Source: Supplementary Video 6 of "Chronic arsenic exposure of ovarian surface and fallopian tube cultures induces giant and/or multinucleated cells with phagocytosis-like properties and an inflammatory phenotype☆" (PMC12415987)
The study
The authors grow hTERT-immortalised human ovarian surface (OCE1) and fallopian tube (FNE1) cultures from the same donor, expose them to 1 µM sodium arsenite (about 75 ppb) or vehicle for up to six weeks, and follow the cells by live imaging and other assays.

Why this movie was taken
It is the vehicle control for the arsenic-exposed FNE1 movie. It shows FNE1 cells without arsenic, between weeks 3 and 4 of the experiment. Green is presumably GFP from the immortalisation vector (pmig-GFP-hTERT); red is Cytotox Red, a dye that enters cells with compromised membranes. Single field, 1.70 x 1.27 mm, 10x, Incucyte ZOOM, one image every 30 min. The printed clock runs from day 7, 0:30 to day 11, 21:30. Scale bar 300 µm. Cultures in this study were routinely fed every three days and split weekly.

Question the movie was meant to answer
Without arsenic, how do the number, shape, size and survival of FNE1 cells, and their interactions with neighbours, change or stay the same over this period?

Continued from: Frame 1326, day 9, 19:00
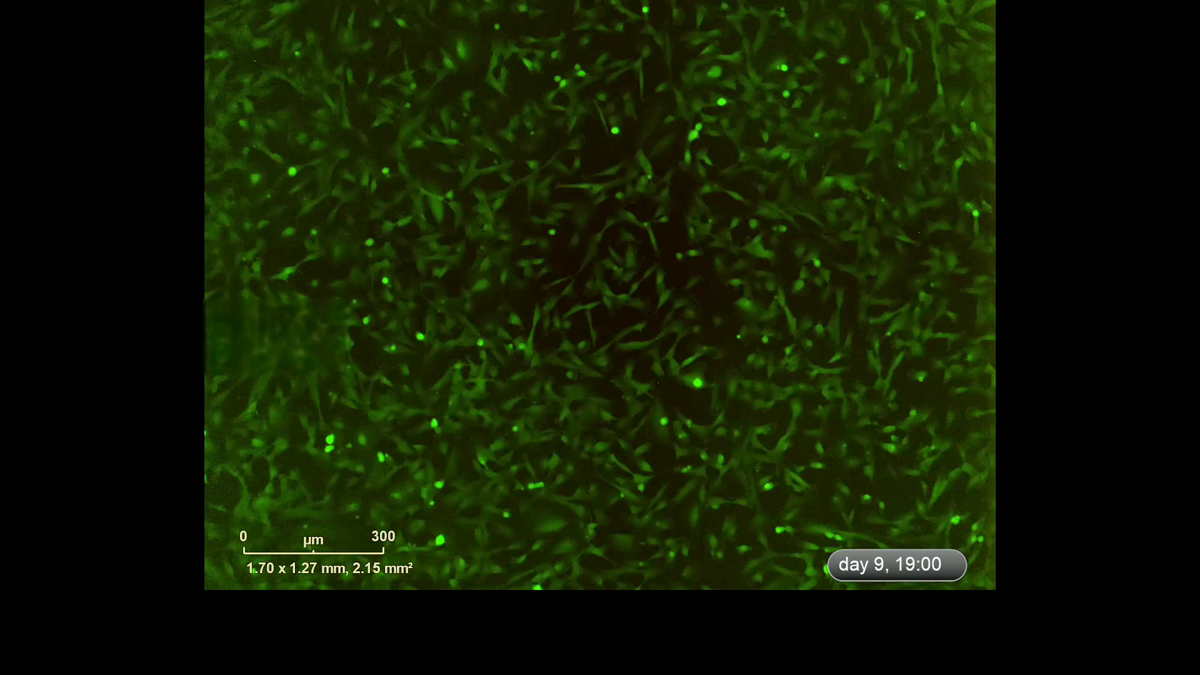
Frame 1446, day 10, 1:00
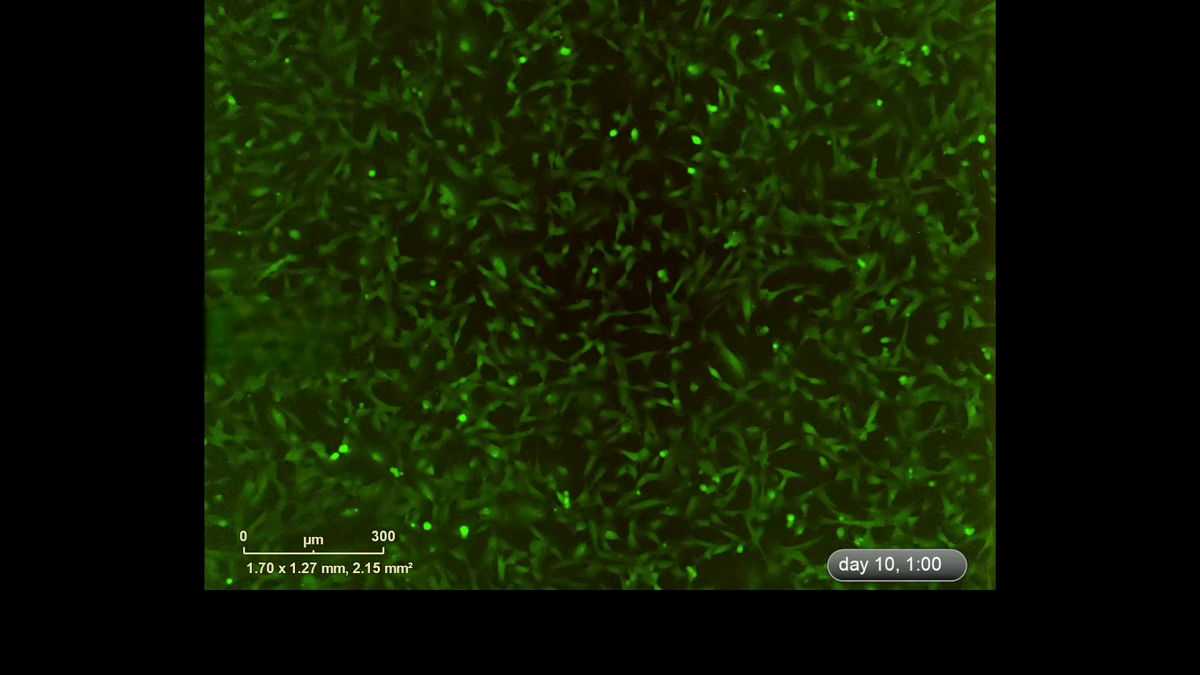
The FNE1 cells keep dividing and crawling. The swirl near the centre has dispersed within one to two hours, so it was a passing alignment, not tissue order held by junctions. Short, multipolar cells replace much of it, and any density gain over six hours is slight.

The large bright body below and right of centre gains a broad, dim margin by 20:00, tapers by 21:00, and by 0:00 is apparently one large elongated cell, with no visible split. It was therefore probably a big, partly detached cell re-forming adhesions, not one delayed in mitosis; it could be polyploid, though nuclei are not visible.

The lower-left pair, by contrast, is still round and close after about 7.5 h, which favours loosely held cells over normally respreading daughters. A round body below it also persists, drifting about 50 µm. Cytotox Red marks no clear cell, so these weakly spread cells apparently keep intact membranes. The broad oval cell left of centre spreads into a dim, pointed outline by 20:00–21:30 and a broad patch afterwards, with no split seen. A second large flat cell now lies just below and to its right, the two staying apart from the stream of smaller neighbours.

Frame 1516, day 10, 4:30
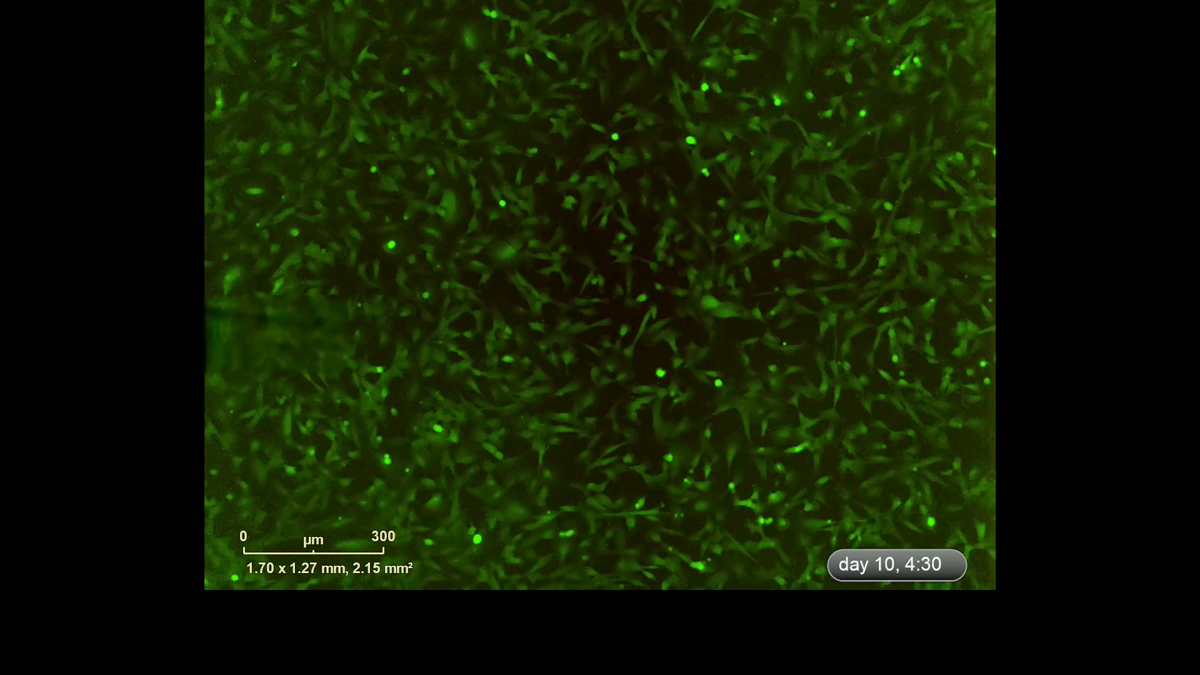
The FNE1 cells keep cycling and crawling, with no clear density gain in 3.5 h and no sheet forming. A cell in the right half is round by 3:30, becomes an elongated, double-looking body at 4:00 and is no longer bright there at 4:30. This is a good candidate for mitosis and quick respreading, although the daughters cannot be traced among their neighbours.

The large elongated cell right of centre is now motile. It apparently shifts about 100 µm and meets another broad cell by 3:30. By 4:30 the two outlines form one broad mass, more likely overlap than fusion, though membranes cannot be resolved here. Its size therefore does not prevent it from adhering and migrating.

The lower-left pair stays round until 2:30, then is lost by 3:30. Late respreading or drift are both possible, but the round body below it persists. In the upper right, several small bright bodies gather into a cluster, which could be loose cells or apoptotic blebs. Cytotox Red marks no clear cell there or elsewhere, so membrane rupture remains undetected.

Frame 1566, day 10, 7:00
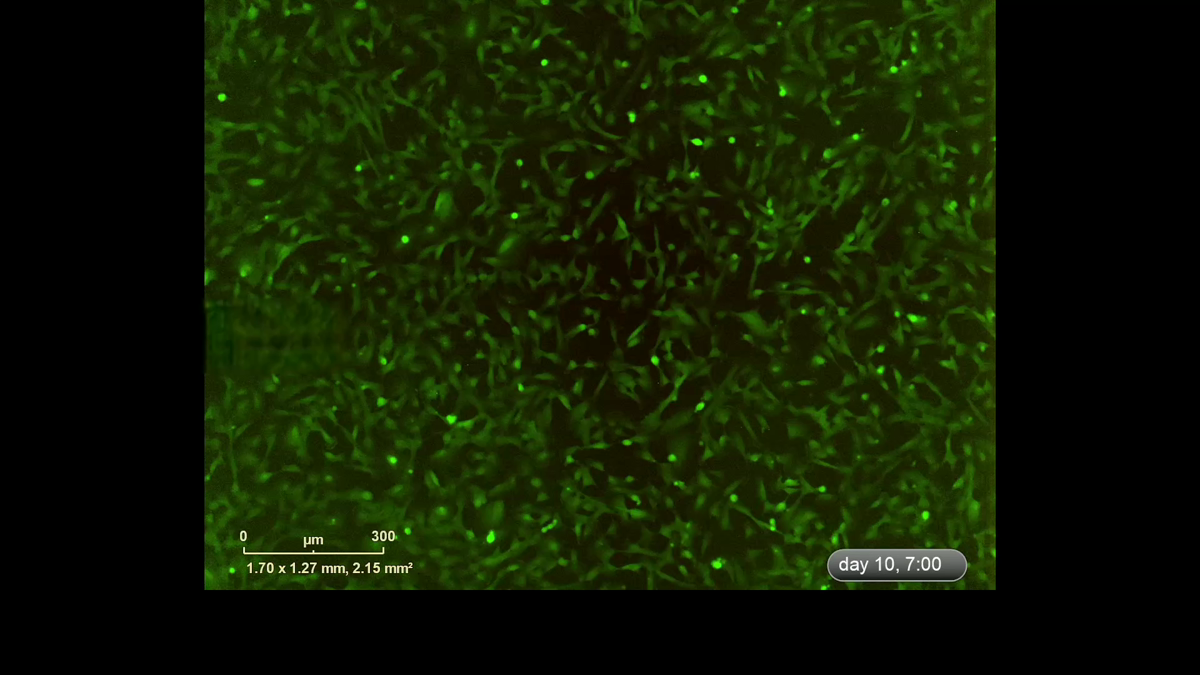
The FNE1 cells keep migrating and dividing, with no clear density gain in 2.5 h, and their contacts still give way easily. The two broad cells right of centre come apart by 5:30, so their joined outline was overlap or brief contact, not fusion. Nearby, cells draw back to open a gap roughly 100 µm wide by 6:00. Elongated cells then line one side of it, as expected where traction outweighs junctional adhesion.

Toward the right edge, a round cell at 5:00 is replaced by a tight pair at 5:30, neither bright by 6:00, a good candidate for cytokinesis and rapid respreading. A larger round cell above and right of centre, apparently round since about 22:30 on day 9, instead stays so until 6:30 and is stretched at 7:00. It was briefly lens-shaped at 1:30 too, so this may be a passing deformation, although late division or reattachment is possible. Left of centre, the broad oval cell and the second large flat cell barely move. The oval cell can apparently be followed from the start of the movie, which supports a less motile, non-dividing subset.

At right, a knobbly cluster appears at 5:30 and compacts by 6:00. Cytotox Red marks no clear cell, there or elsewhere.

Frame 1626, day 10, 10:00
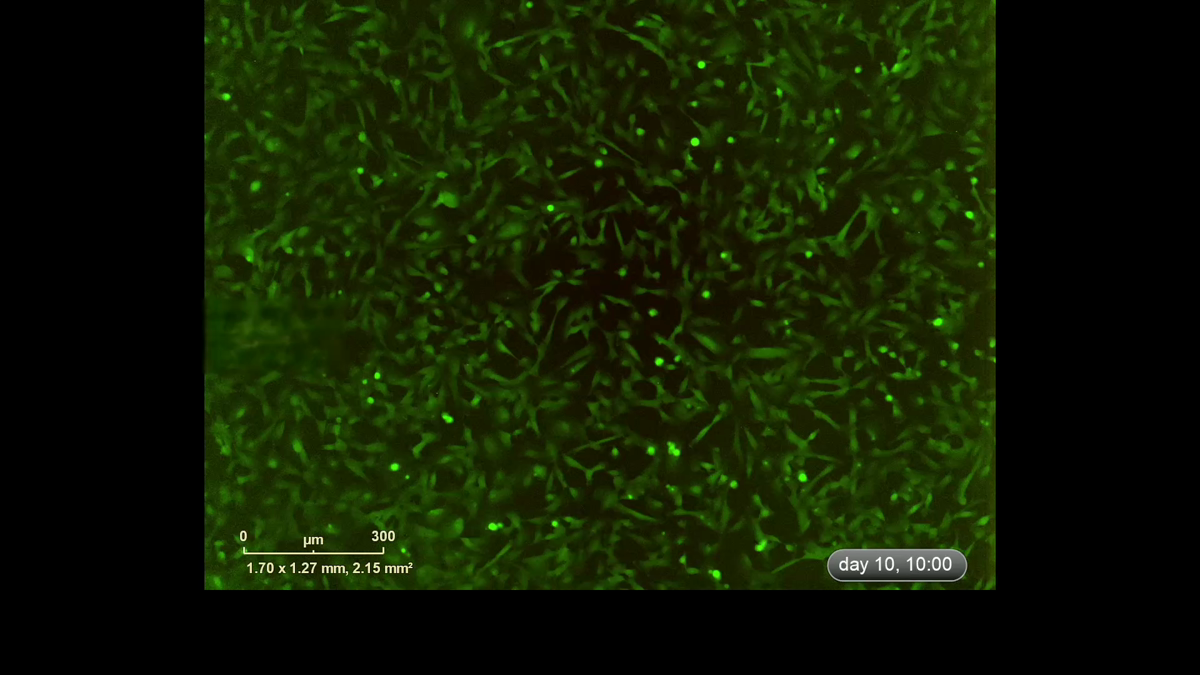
The FNE1 cells keep crawling and dividing with no clear density gain in three hours, and the round cells again look mostly like a weakly adherent group that comes and goes. The larger round cell above and right of centre is round again by 7:30 and stays so in nearly the same place to 10:00, so its elongation at 7:00 was neither division nor reattachment. The compacted cluster at right likewise remains bright and unspread, drifting about 50 µm. Nearby, a short row of small round bodies appears by 9:00 and lasts at least an hour, perhaps loose cells or successive daughters. None is clearly Cytotox Red-positive, so membrane rupture is not evident.

Left of centre, both large flat cells hardly move; the second dims after 8:00 as if thinning, but stays in place. Right of centre, a large cell lengthens until 8:30, contracts to a bright compact body at 9:00 and lies stretched along a new axis by 10:00, so it can release, round up and re-adhere within an hour or so without dividing. Elongated cells now bound small openings in the upper right, but neighbours keep reshuffling, and there is still no cohesive sheet.

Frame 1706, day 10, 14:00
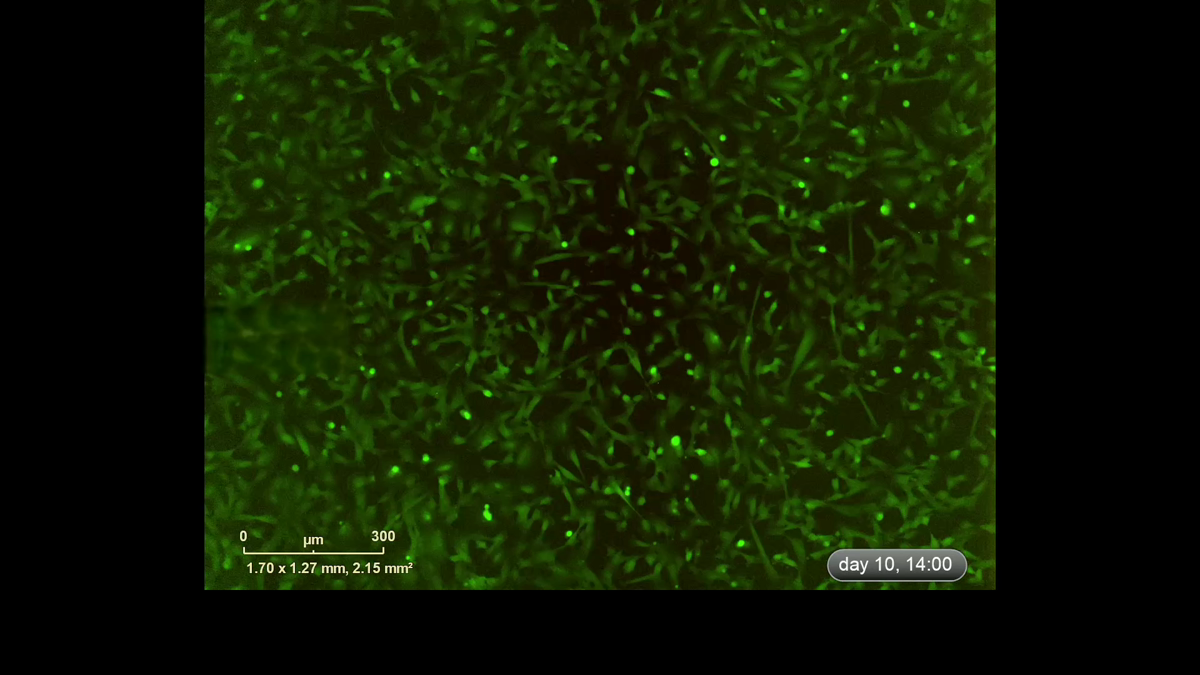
The FNE1 cells keep crawling with no clear density gain in four hours, and the largest cells show that big size does not fix their shape. Right of centre, a broad cell lies extended until 11:30, shortens into a bright-cored oval by 12:00, then re-extends along a steeper axis by 14:00, its centre only about 50 µm away. This repeats its contraction of 9:00 and suggests that it releases one end, contracts and re-adheres. Its large neighbour apparently rounds by 12:30 and dims by 13:30, with no visible split.

By 13:30–14:00 several very thin spindles, some over 100 µm long, stretch beside openings in the right half, probably pulled between anchored ends. The earlier upper-right openings had already broken up, so these borders are temporary.

Nearby, one cell is bright and round only at 10:30, as in a quick mitosis. Round cells above centre and near the right edge instead persist throughout, favouring weak attachment or mitotic delay. The cluster at right is lost by 11:30, while a knobbly ring appears briefly around 12:30 and could be blebbing. Cytotox Red marks no clear cell.

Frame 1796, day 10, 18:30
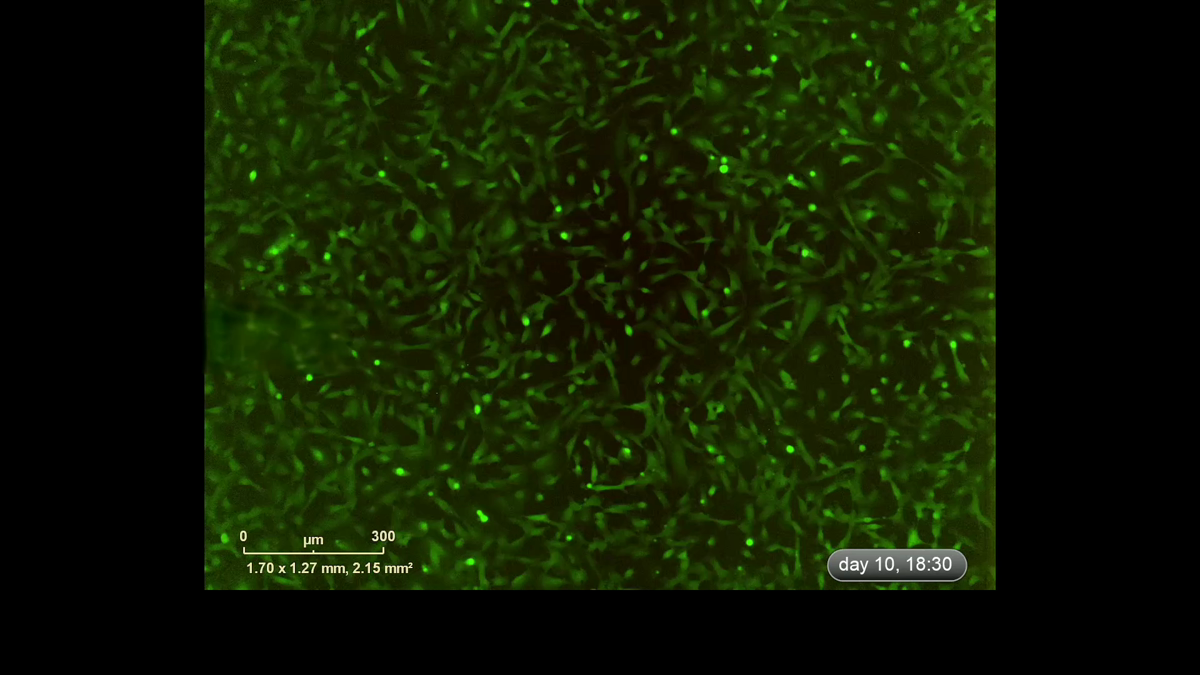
The FNE1 cells keep crawling with no clear density gain in 4.5 h, and the large cell right of centre now migrates steadily. It stays extended and glides roughly 80 µm along its long axis without the shortening seen earlier, probably with front advance and rear release in balance. The thin spindles of 14:00 are mostly gone by 15:30, while others form nearby, so such stretching is transient.

Low in the field, elongated cells curve around an opening by 16:30, with a few compact cells inside, and a similar ring remains at 18:30. It may be contact alignment, as with the earlier swirl.

Just above the ring, a large round body becomes lobed at 14:30, shrinks by 15:30 and is no longer prominent by 16:30, through either division or respreading. The round cell above and right of centre apparently persists, now for about 20 h, and a bright body at lower left for about 17 h. Both outlast any normal mitosis, which favours weak attachment. None is clearly marked by Cytotox Red.

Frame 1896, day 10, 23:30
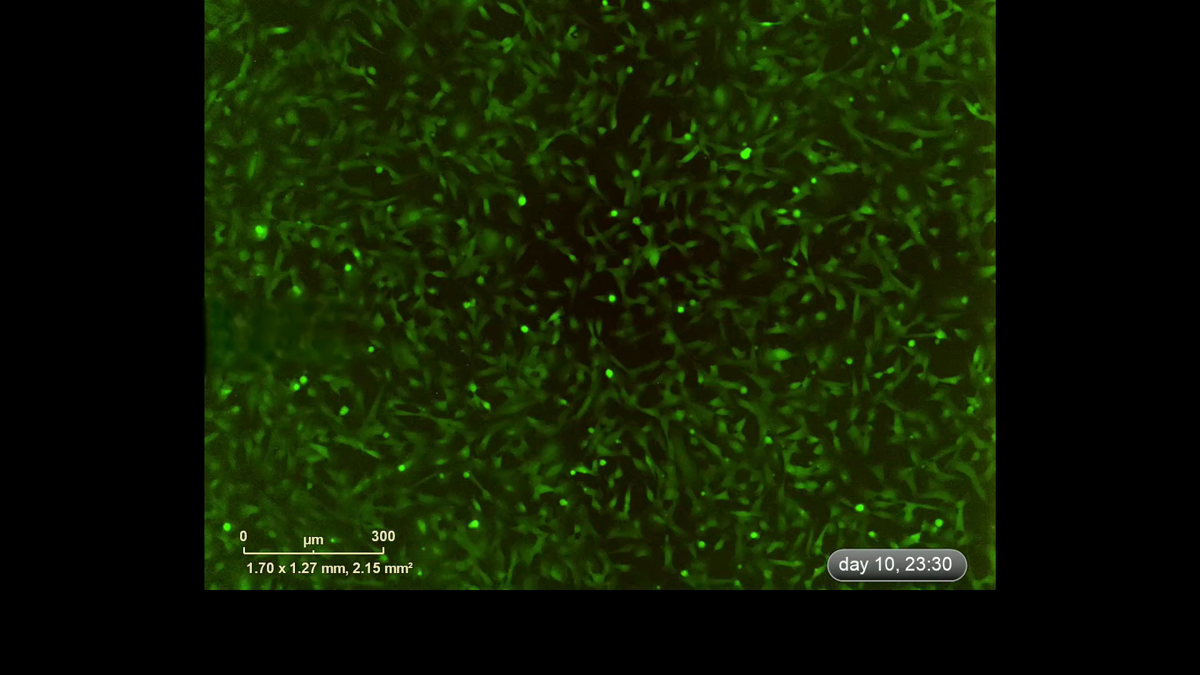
The FNE1 cells keep crawling with no clear density gain in 5 h, although neighbours now change places less from one half hour to the next than they did on day 9. The large cell right of centre did not keep its steady glide. By 19:30 its narrow body is a broad, ragged-edged polygon, and by 23:30 a compact oval, with a net shift of roughly 100 µm or more. It probably released its long rear end and re-adhered, so its migration mode switches within hours.

The round cell above and right of centre has now lasted about 25 h. Smaller round bodies cluster against it around 19:30–20:00, it looks single again by 22:00, then two-lobed at 23:30. This favours a loosely attached clump over mitotic delay, though a late division is possible. Nearby small round bodies also persist, drifting apart.

The low ring opens into a fan of aligned spindles by 21:00–22:00, partly dispersed by 23:30, supporting transient contact alignment. At far left, an irregular bright patch condenses into a compact body, perhaps retracting cells. Cytotox Red marks no clear cell.

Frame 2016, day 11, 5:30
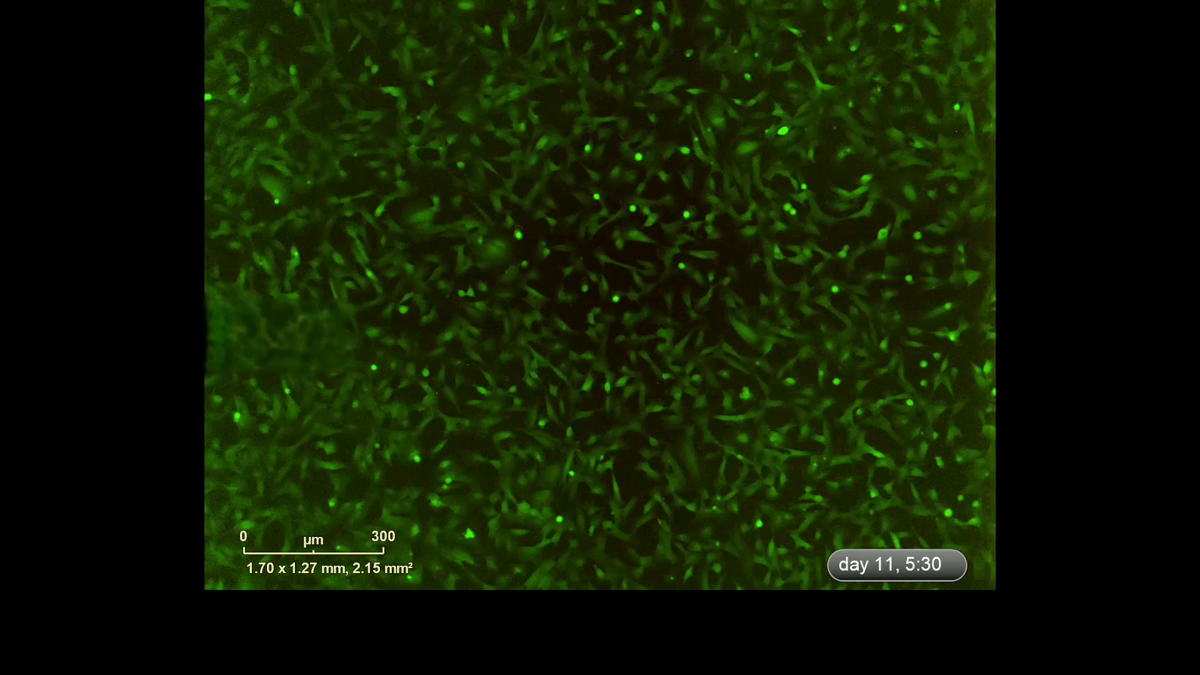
The FNE1 cells keep crawling and remodelling adhesion, with no clear density gain in 6 h and a further slowing of rearrangement, as crowding or spent medium might cause. At far left, the body I took for retracting cells tapers by 2:30, broadens and dims by 4:30, and apparently becomes a large flat oval cell by 5:30, so it was more likely reattaching. The large cell right of centre re-extends from its compact oval, is briefly broad at 2:30, then stays elongated after shifting roughly 100 µm, again switching shape within hours.

The round body above and right of centre has now lasted about 31 h. A small companion comes and goes beside it until 2:30, so the lobes of 23:30 were not a clear division. By 5:30 it is oval with a dimmer centre, possibly starting to flatten. The small round bodies below it stay close together rather than continuing to part. Farther right, another cell stays round from 1:30 to 5:30, either delayed in mitosis or weakly attached. Cytotox Red marks no clear cell.

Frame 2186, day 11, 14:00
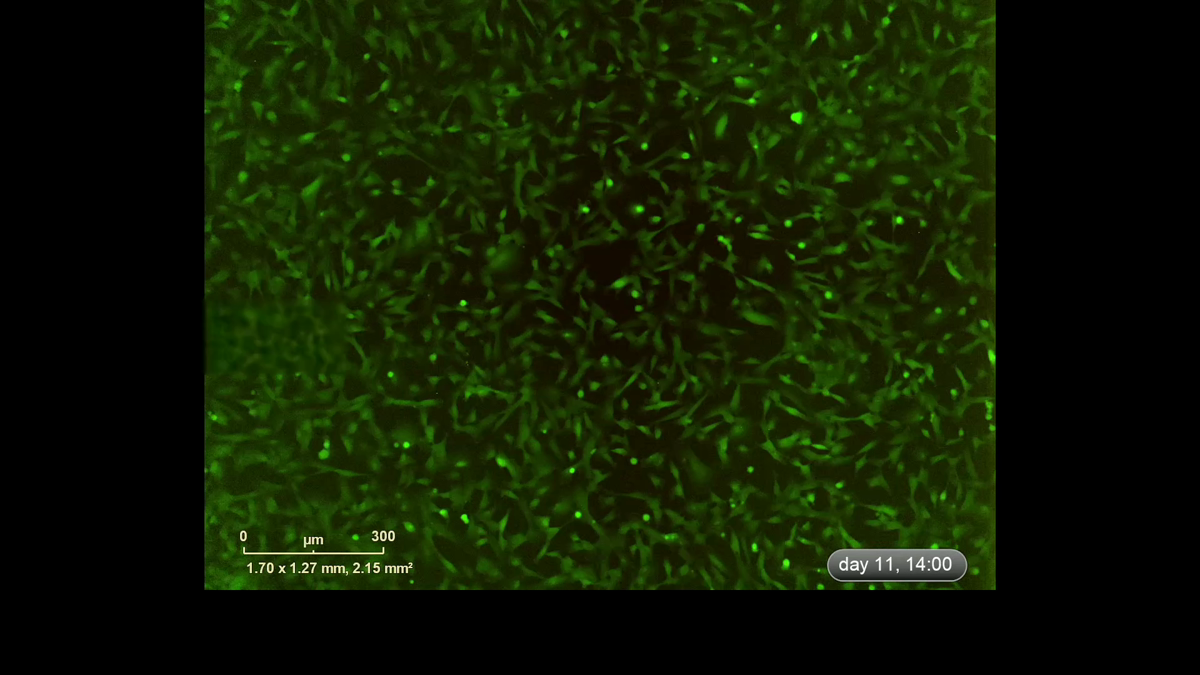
The FNE1 cells keep crawling, slowly now, and remodelling contacts with no clear density gain in 8.5 h, so any division is not closing the gaps into a sheet. The round body above and right of centre begins to stretch, becoming lens-shaped by 8:30, but does not flatten as I suggested. A smaller companion lies against it by 9:30, the two form a double body by 11:00, and they are a compact, lobed mass by 12:30–14:00. After about 40 h, this favours loosely adherent cells clumping over mitosis.

The small round bodies below it cluster until 11:00, then lie about 50 µm apart by 14:00, so their closeness was temporary.

The large cell right of centre shifts only about 50 µm while its long axis turns, probably by re-anchoring its ends. Left of centre, both large flat cells also stay nearly in place as neighbours reshuffle, the lower one spreading to a rounded patch roughly 90 µm wide with no split seen, again supporting a less motile subset. Cytotox Red marks no clear cell, so membrane rupture remains undetected.

